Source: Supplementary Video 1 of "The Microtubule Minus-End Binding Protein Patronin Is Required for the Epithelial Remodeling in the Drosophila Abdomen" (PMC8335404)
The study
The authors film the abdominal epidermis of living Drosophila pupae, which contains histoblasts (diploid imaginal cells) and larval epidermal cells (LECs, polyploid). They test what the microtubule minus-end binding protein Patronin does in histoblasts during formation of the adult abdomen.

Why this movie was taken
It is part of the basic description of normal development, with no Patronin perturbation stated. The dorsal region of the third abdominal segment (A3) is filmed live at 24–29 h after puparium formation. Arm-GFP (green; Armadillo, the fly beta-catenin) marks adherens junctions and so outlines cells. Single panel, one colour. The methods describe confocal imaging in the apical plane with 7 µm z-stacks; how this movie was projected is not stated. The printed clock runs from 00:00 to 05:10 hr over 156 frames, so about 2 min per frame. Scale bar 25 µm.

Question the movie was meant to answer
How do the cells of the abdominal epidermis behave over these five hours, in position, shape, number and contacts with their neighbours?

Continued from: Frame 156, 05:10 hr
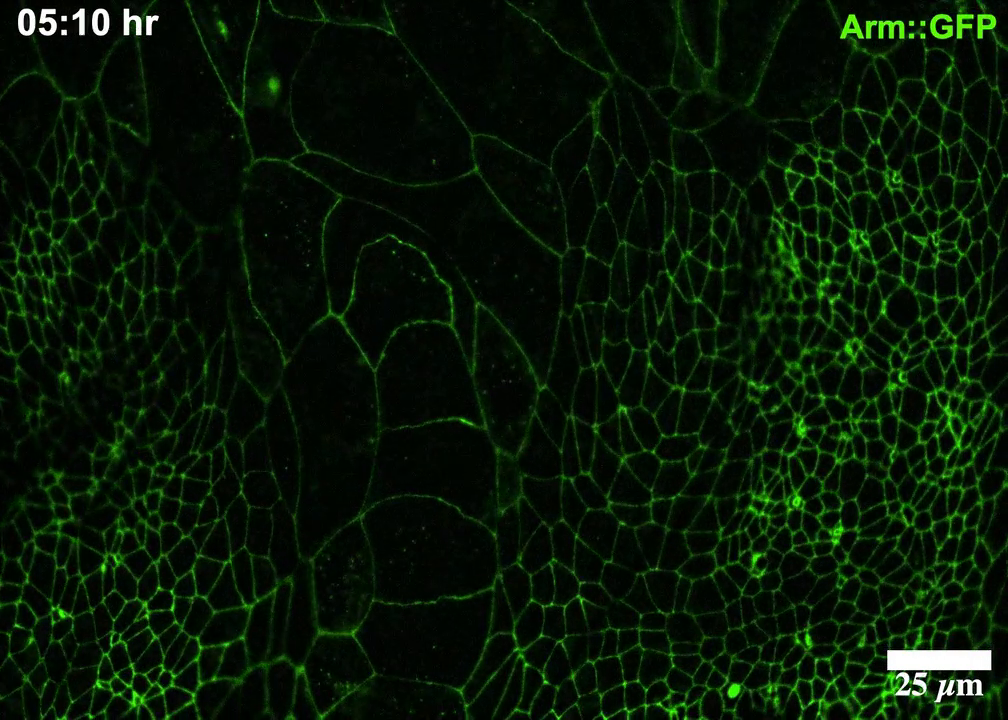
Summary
The pupa replaces its larval skin without opening it: histoblasts divide and spread while LECs shift, constrict and leave the sheet they share. At 00:00, two crowded nests face large LECs. Histoblasts round to 7–9 µm and divide within minutes throughout. The nests move from the start, about 8–10 µm per hour, cores as well as fronts; by 03:28 the larger nest's front has advanced roughly 40 µm. LECs close one at a time, at the fronts as well as between the nests. A small presumed LEC shuts by about 00:30 and an oval one ahead of the smaller nest by 00:50; two column LECs are streaks by 01:32 and 01:54; two ahead of the larger nest close between 01:54 and 02:14; a tapered column LEC ends at 03:08; three more at the fronts follow from 04:30 to 05:04. Junctions stay joined wherever focus allows. LEC constriction and histoblast pressure probably act together, and in other work LECs also migrate, posteriorly until about 28 h and then dorsally [PMC3314956]; no force was measured here. Replacement is unfinished at 05:10.

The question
The movie answers this partly: clearly for position and shape, less so for number and contacts. Histoblast nests advance while LECs retreat (compare 00:00, 01:54, 03:28 and 05:10). Histoblasts round and divide, as at 00:48–01:02 and 03:36–03:40, and many stretch near the fronts. LECs narrow, shorten or collapse: one at the column's edge falls from about 600 to 100 µm² between 00:48 and 03:28, then nearly stalls. About ten LECs lose their apices, but histoblast number was not counted. Contacts are remade where LEC apices close and neighbours meet, visible at 00:36–00:56, 02:00 and 03:08. Histoblast neighbour exchange was not followed, and basal exit and LEC death lie outside this apical view.

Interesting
1. From about 03:30, tiny Arm-GFP-rich apices, some ring-shaped, stand out at fixed positions in the larger nest, with similar spots in the smaller nest by 05:10. They could be sensory-organ cells, whose precursors first divide among A3 histoblasts at about 27–28 h [PMC2409322], or constricting histoblasts. Their persistence is clear, their identity is not. Film with a neuralized or Senseless reporter and a caspase sensor.

2. In several LECs that close, Arm puncta give way to diffuse label as the apex shrinks; in the edge LEC this label rises about fivefold while a large column LEC stays dark. Armadillo may simply be concentrated in a smaller apex, or its traffic may change: LEC loss is known to accelerate as endocytosis declines [PMC11472926]. Few cells were followed, and some punctate LECs also remain. Score puncta and label against exit time with Rab5 and Rab7 markers.

3. Column LECs compact mainly along its length, and from both ends: upper junctions sink by up to about 40 µm and a lower one rises about 9 µm, towards a curved cross-junction that moves only a few micrometres. That junction may be anchored, or simply where the two movements balance. In other work a row of LECs separates the nests of neighbouring segments [PMC3314956], so this column probably marks that border. Cut junctions by laser, image myosin, and mark compartments with engrailed.

